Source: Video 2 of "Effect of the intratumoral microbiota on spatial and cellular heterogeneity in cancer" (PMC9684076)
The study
The authors map bacteria in human oral and colorectal tumours with spatial profiling and single-cell RNA sequencing, then use co-cultures to test how one common tumour bacterium, Fusobacterium nucleatum, acts on cancer cells and immune cells.

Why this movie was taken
It is part of the co-culture tests. Spheroids of human colorectal cancer cells (HCT116 according to the matching figure) were kept for 12 h without (left, "F. nucleatum-") or with (right, "F. nucleatum+") the bacterium at 100 bacteria per cell, embedded in collagen gel and filmed by live confocal microscopy. Green is Lifeact-GFP, an F-actin reporter expressed by the cancer cells; magenta is FM 4-64 FX membrane dye used to label the bacteria; overlap looks white. The movie includes whole-spheroid views with a clock (h:min:s) and magnified views; the final magnified frame has no clock or scale bar. The caption says 18 h in total; the matching figure says 19 h. Frame interval is not given. Scale bars 100 µm.

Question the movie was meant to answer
How do the spheroids and their cells behave in the surrounding gel over time, and does this differ between the two conditions?

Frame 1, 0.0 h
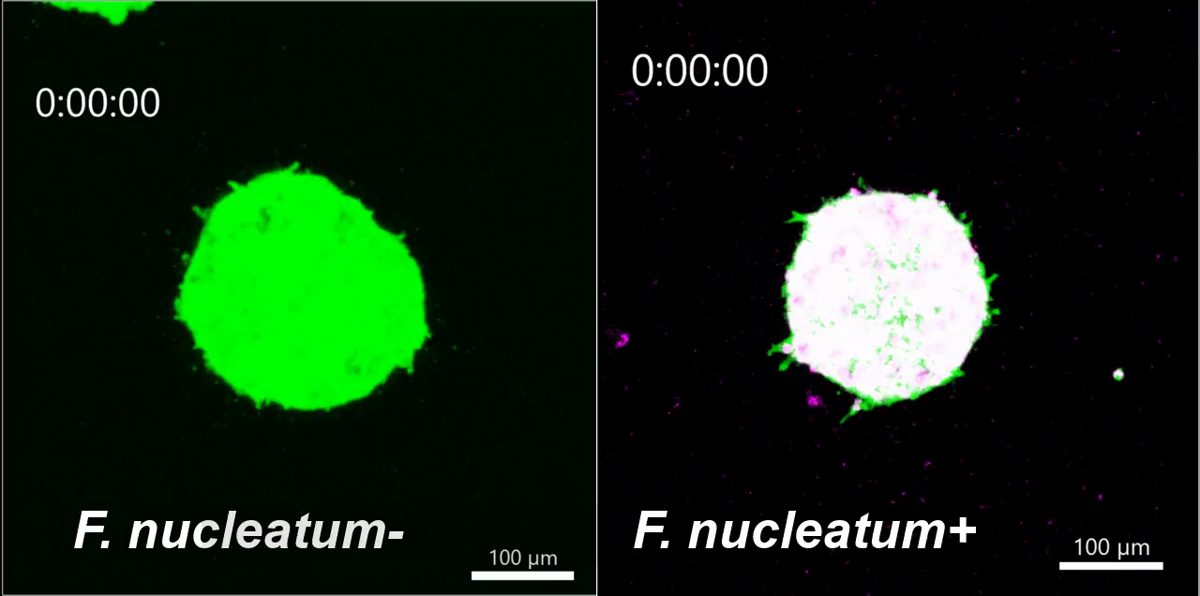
Each spheroid is a ball of HCT116 colorectal cancer cells, epithelial cells held together by cadherin junctions and a contractile actin cortex. For a cell to leave, actin-driven protrusions must grip the collagen and pull harder than its neighbours hold it back. The experiment asks whether 12 h with F. nucleatum, which in other work binds E-cadherin through FadA and Gal-GalNAc through Fap2, shifts that balance.

At the start of filming both spheroids are compact and cohesive, roughly 200–240 µm across, the infected one somewhat smaller. Their rim cells already extend short, Lifeact-rich spikes into the gel, with or without bacteria, so early probing of collagen does not require infection. No invading strands or streams of single cells are visible; one small body carrying both signals lies apart from the infected spheroid, perhaps a shed cell or fragment.

Membrane dye covers nearly the whole infected spheroid, with dye-rich clumps at its rim and specks scattered through the gel, probably bacteria. This fits heavy bacterial association, but FM dye can pass into host membranes and the signal is saturated, so it cannot show how many bacteria are inside cells. The peripheral spikes are mostly actin without dye.

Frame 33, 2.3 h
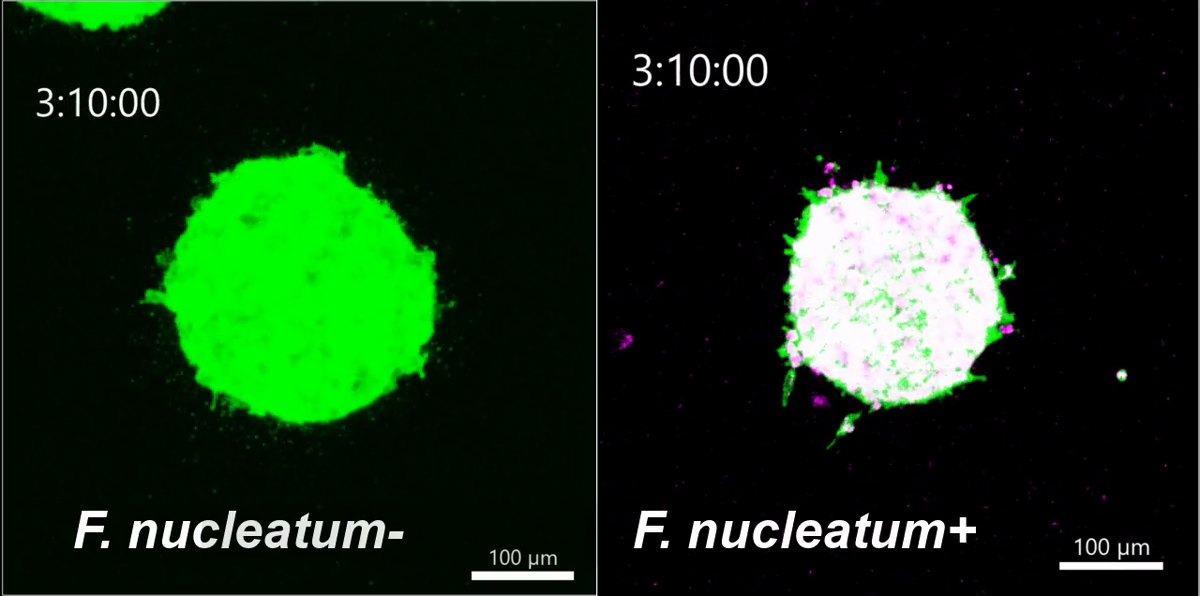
By 3 h 10 min on the movie clock, cells are beginning to work loose from the infected spheroid, while the uninfected one advances as a cohesive mass. At the lower rim of the infected spheroid, a dye-positive cell whose short process was already out at 0:00 lengthened it over the first 1–1.5 h, and the whole cell then drew out beyond the margin. Its rear has tapered to a fine tip ending at, or barely short of, the rim, with contact thinning and returning from frame to frame. A second elongated body is parting nearby. This order suggests traction on collagen, then stretching of cell–cell contact rather than a clean break.

Not all probing succeeds: another cell's long protrusion, out for a little over an hour, shortened at about 1:40 and was only a blunt lobe by 2:00, so the cell pulled it back in. Small dye-rich bodies appeared just outside the upper rim and could be shed fragments or bacteria-laden cells.

The control widened by roughly 12%, its rim ruffling and fine Lifeact-positive specks accumulating around it, possibly vesicles or membrane fragments. Division alone would probably give less widening in 3 h, so spreading or loosening likely contributes. The infected spheroid widened by only about half as much.

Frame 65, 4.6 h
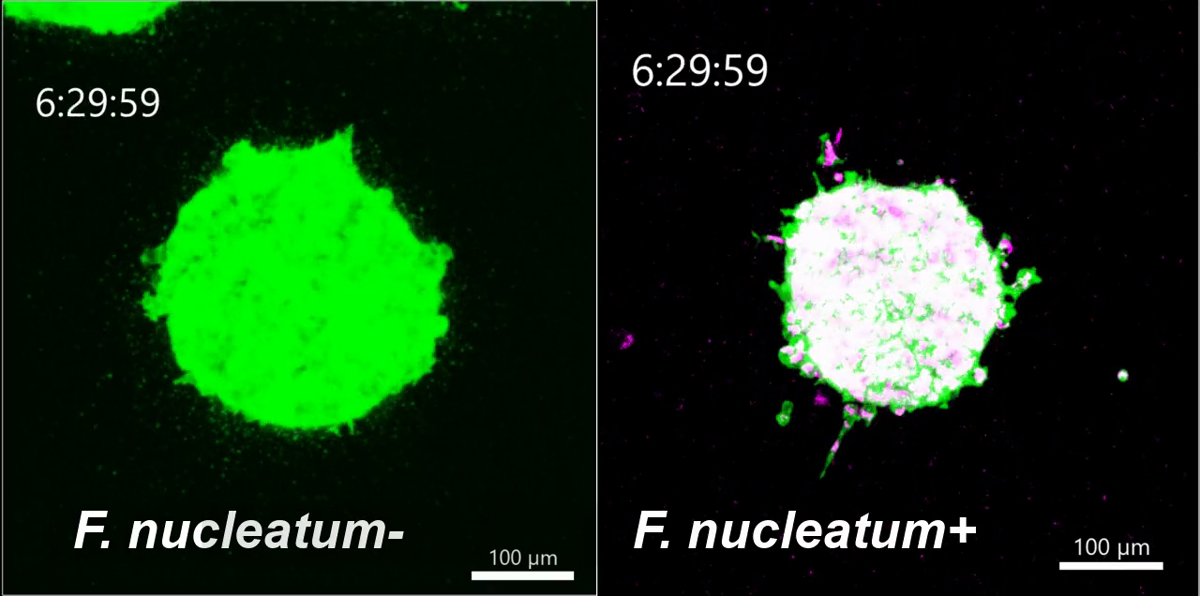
Infected rim cells are turning from brief probing to sustained protrusion, but few travel far. Between 3:10 and 6:30, the process below the infected spheroid advanced by about 30 µm and stayed out for hours, suggesting stable collagen adhesion. The cell behind it slimmed into a spindle with several dye clumps strung along it. Its rear broadened against rim cells from about 3:20–3:40 and later abutted a cluster of dye-rich ones, so this cell behaves as a leader still held, or held again, by its neighbours.

The neighbouring elongated body did separate, by 3:30. It has since alternated between round and stretched while creeping only about 17 µm in 3 h, as though leaving neighbours is easier than crawling through collagen. Rounded, dye-positive cells increasingly bulge from the lower rim, consistent with weakened junctions, though division or dying cells could look similar. Above the spheroid, a dye-rich cell with some Lifeact stretched outward, and a Lifeact-negative, dye-only rod lay beside it by 6:30.

The control's upper edge drew into a pointed, multicellular corner flanked by concave rim, probably tension between anchored cells, with no cell breaking away. It widened another 7% or so, the infected core about 4%.

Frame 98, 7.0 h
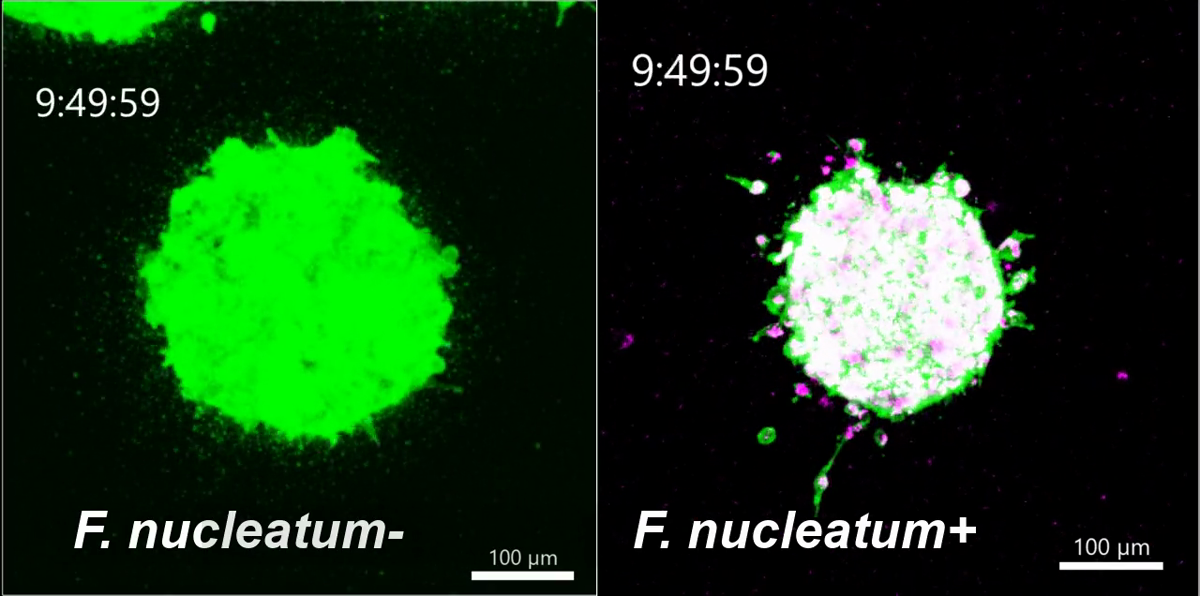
Infected cells are now moving their bodies into the collagen as well as reaching into it. Below the infected spheroid, the long spindle shortened between about 7:00 and 8:10 as its dye-bearing contents gathered into a thicker body near the front. It then re-extended, carrying that body about 70 µm out by 9:50 on a thin trailing tail. This resembles a mesenchymal cycle of reach, grip and pull, with rear adhesion released slowly. At the upper left, a rim cell forked, stretched into a rod while still attached at 7:30, and was free by 7:50. It rounded by 8:40 and pointed a protrusion outward from about 9:20. A lower-rim cell also protruded at 9:20–9:40, and a separate body lay there by 9:50.

The earlier escapee has crept roughly 25–30 µm farther. Not all separated bodies are invaders: the distant one lost Lifeact but kept dye by 8:40, probably dying, and the dye-only rod above the spheroid broke into pieces. The dye-rich cell beside that rod kept its Lifeact and stayed close to the rim.

The control widened slightly and stayed cohesive. A compact Lifeact-positive body came into view beside its uninfected neighbour from beyond the field, so where it came from is unknown.

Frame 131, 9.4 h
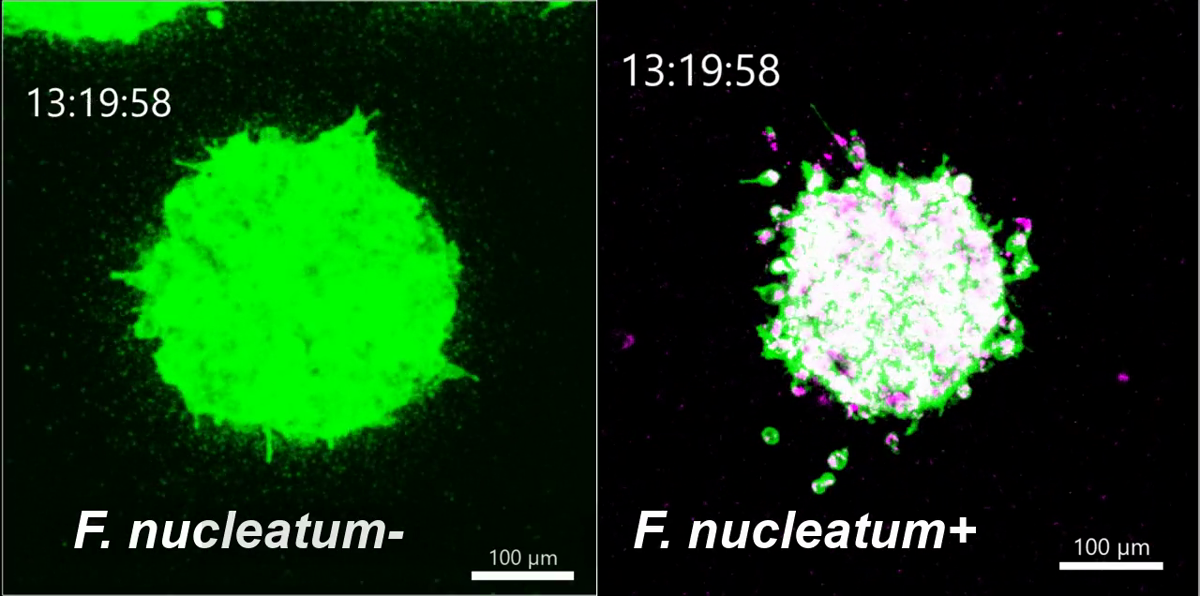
The leader below the infected spheroid has now separated, leaving with a follower. A dye-rich body at the rear of the long process gained a clear Lifeact outline by 11:00, and by 11:30 the pair was linked to each other but no longer visibly to the rim. The link then shortened, drawing the bodies together with the front cell advancing little, as expected when contractile actomyosin outlasts rear adhesion. The front cell withdrew its process and rounded at about 12:30, and by 13:00 it had two lobes, each with a dye clump. Rounding followed by two lobes within half an hour fits mitosis, so this cell is probably dividing outside the spheroid, though no nuclear marker confirms it.

Freedom does not ensure travel. The upper-left cell repeatedly stretched, rounded and branched in new directions near the same spot, suggesting unstable polarity or grip, while the earlier escapee stayed round and stationary. Above the spheroid, a thin actin process several tens of micrometres long grew outward from the dye-rich cluster, so at least one cell there is probably alive.

More infected rim cells bulge individually. The control grew longer, broad-based spikes, so it too pulls on collagen, but its cells stayed joined.

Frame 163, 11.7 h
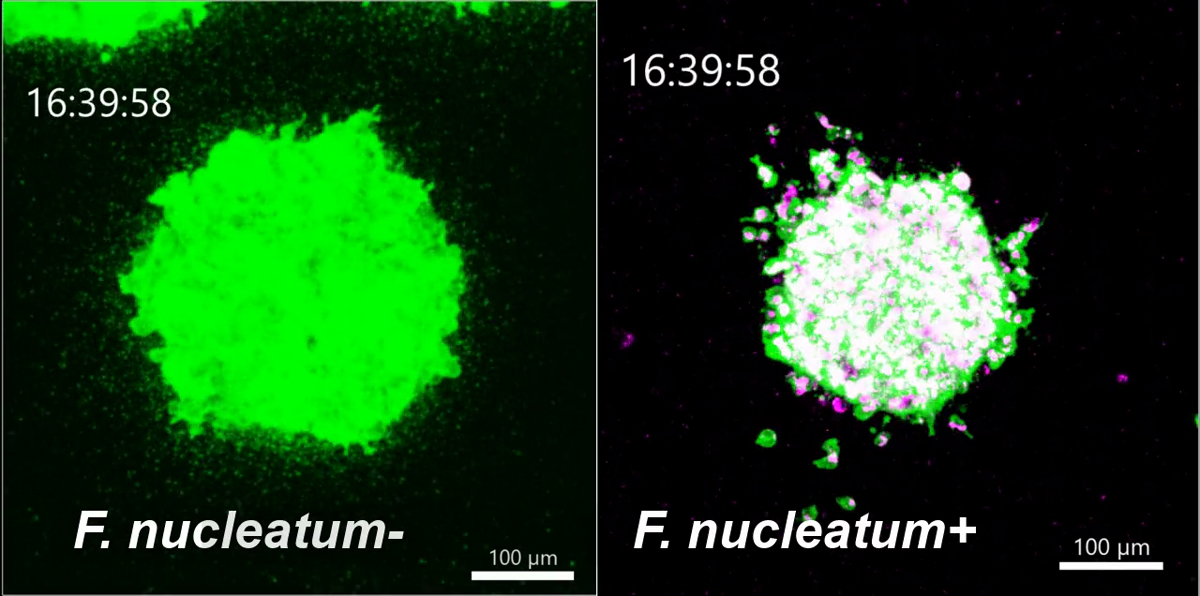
Infected cells keep dispersing and at least one has probably divided outside the spheroid, but polarity and grip remain short-lived. Below the spheroid, the two-lobed front cell drew out into a process-bearing body with two separate dye clumps by 15:00. It became two linked bodies by 15:30 and two separate cells by 16:00–16:10, each keeping one clump; both ended roughly 30 µm from the 13:20 position. That sequence strongly suggests division, then daughters pulling apart. The early escapee stretched into a spindle at about 14:10–15:10, then rounded by 16:00 near its starting place, gripping without sustained traction.

At the upper left, the detached cell rounded at about 15:00 and was two-lobed by 15:30, possibly another division, though separate daughters did not emerge. A rim cell there extended a broad actin-rich process by 15:00, and by 16:40 a lobed, multicellular cluster projected, so escape may be partly collective. Beyond it, dye-bearing material shifted outward along the thin process, perhaps a cell body being pulled forward.

The uninfected spheroid's long spikes retracted, the bottom one between 15:00 and 15:30, while blunt lobes filled out its lower margin. Its cells protrude too, but intact junctions probably turn that pulling into shared, modest spreading. Its neighbour budded one small round body, separate by 16:40, so release is not exclusive to infection.

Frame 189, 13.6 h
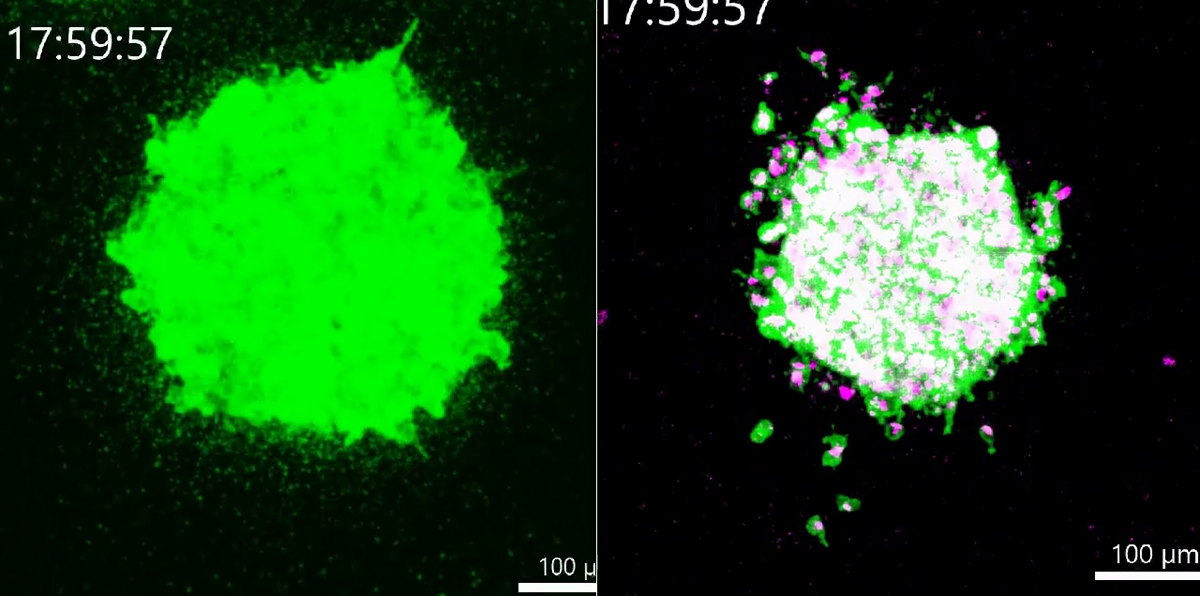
The uninfected spheroid is probing the collagen again without releasing cells. Its upper corner drew out a thin, actin-rich spike between about 17:30 and 17:50, reaching roughly 30–40 µm and still extended at 18:00. A finer one on the flank appeared by 17:10, lengthened until 17:50 and was shortening by 18:00. The retraction I described earlier was therefore one phase of a repeated cycle, and junctional cohesion, rather than inability to protrude, probably keeps these cells together. The view zooms in here, so the apparent growth of both spheroids is not evidence of expansion.

Below the infected spheroid, detached cells still reach back toward one another. One of the two probable daughter cells extended a thin process toward the spheroid by 17:30, while the former follower extended one to meet it. At 17:50 an actin-rich strand joined them, and by 18:00 that link was gone and a gap of about 16 µm separated them. This suggests brief contact without a lasting junction, or processes merely overlapping in projection. On the upper-left flank, cells remain scattered as rounded or short-process bodies, with little outward progress.

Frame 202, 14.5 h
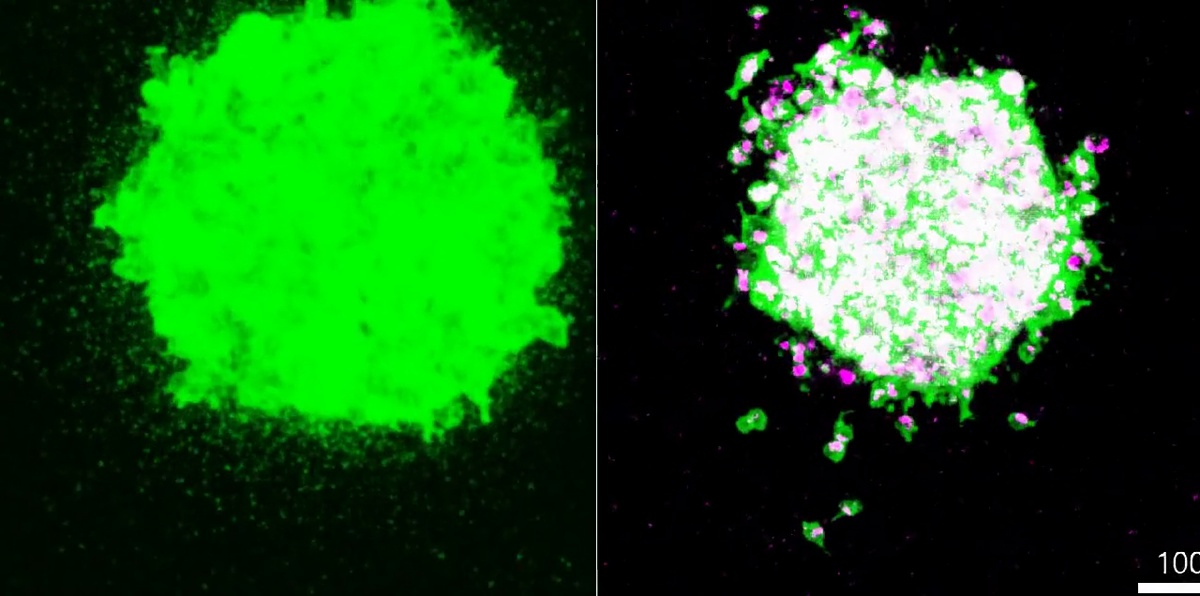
Neither spheroid changes course in these last 20 minutes: cells keep reaching and pulling on collagen within minutes, but the balance between cohesion and dispersal holds. In the control, the long corner spike shrank to a short point between 18:00 and 18:10, while blunt fingers formed along the lower edge. No cell broke away, which supports the idea of repeated probing held in check by junctions. The apparent growth is still the zoom.

Below the infected spheroid, the daughter cell that had just lost its link to the former follower turned to a different partner. By about 18:20 it extended a thin process toward its sister, whose outward tail had thinned, but the tip stopped roughly 7–9 µm short. Its protrusions therefore change direction within tens of minutes, more like wandering polarity than a restored junction. A nearby cell drew in its outward tail and became more compact. At the upper left, a rounded cell stretched into a spindle by 18:20, so detached cells there remain able to polarise.

On the opposite flank, a compact dye-rich body became a speckled cluster by 18:10, possibly a blebbing or dying cell, or bacteria dispersing.

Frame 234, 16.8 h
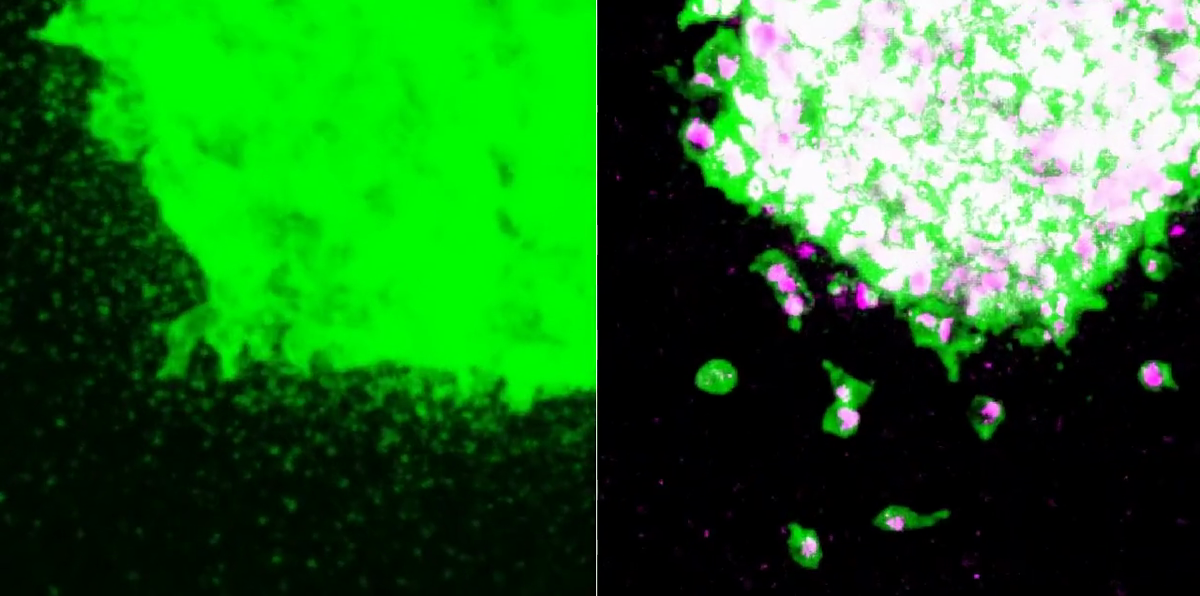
Protrusion and retraction remain fast in both spheroids, but only the infected one has cells reorienting freely outside it. The two probable daughter cells came within about 5 µm of each other without visibly joining. The inner one then withdrew the process it had aimed at its sister and extended a tapering one the opposite way, and their centres moved from about 30 to nearly 50 µm apart after allowing for the zoom, so meeting a neighbour did not re-establish contact. Elsewhere the leftmost cell rounded up, perhaps losing grip or preparing to divide.

At the infected rim, one long spike shortened late while a new one formed beneath a neighbouring dye-positive cell, and a lower-flank cell rounded just off the margin after being linked to it by thin processes. Most detached cells keep one or two compact dye clumps within their Lifeact outline, compatible with internalised bacteria or endocytosed host membrane.

The flank's speckled body split into Lifeact-negative pieces, favouring cell death. The control's lower spike lengthened, then shortened; its corners drew out, but no cell detached. The clock has left the view; five further image steps have passed, about 50 min if the 10-min interval continued.

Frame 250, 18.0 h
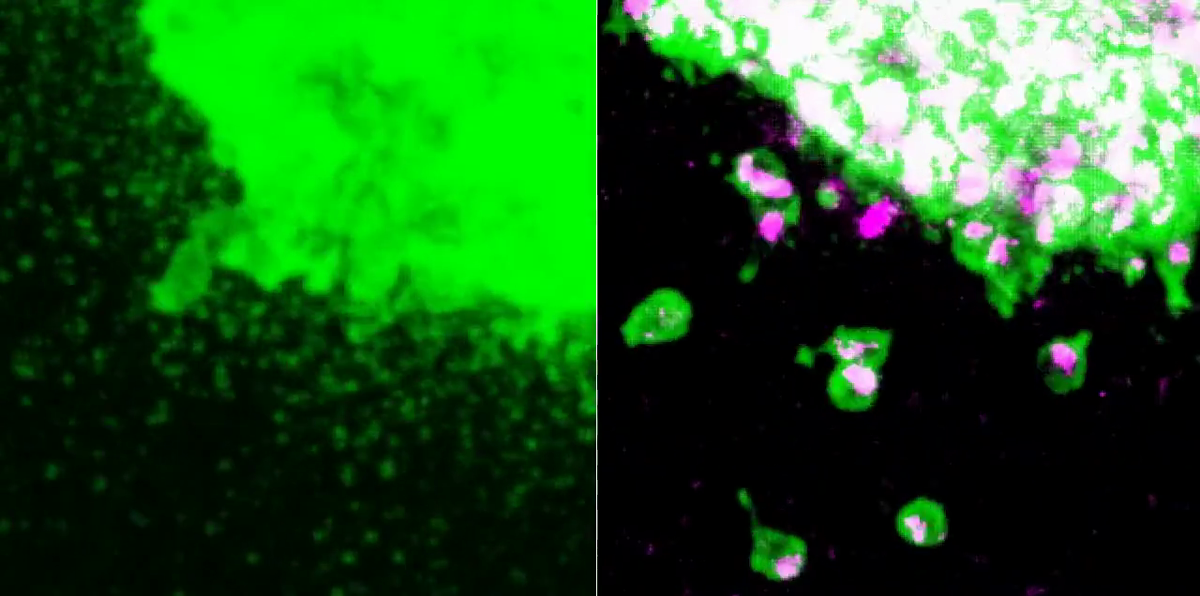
Detached infected cells keep switching between gripping collagen and rounding up, with little clear outward progress. The leftmost cell, rounded at the start, re-formed a pointed teardrop without dividing, so loss of grip now explains its rounding better than preparation for mitosis. In the outermost pair, one cell withdrew its long outward process, raised a short one toward the spheroid, then rounded. Its partner extended a process back toward the spheroid that thinned to a thread, suggesting no persistent outward cue.

Near the rim, a dye-laden cell, or two overlapping cells, lengthened a trailing process while its dye clumps regrouped inside the Lifeact outline. This fits cargo carried within cells, whether bacteria or endocytosed membrane. The rim's long spike lengthened, then retracted into a broad base.

The control's lower corner now bears an elongated, probably single-cell body that persisted and thickened. It still appears attached, so uninfected cells can begin to emerge, but full release remains seen mainly with infection.

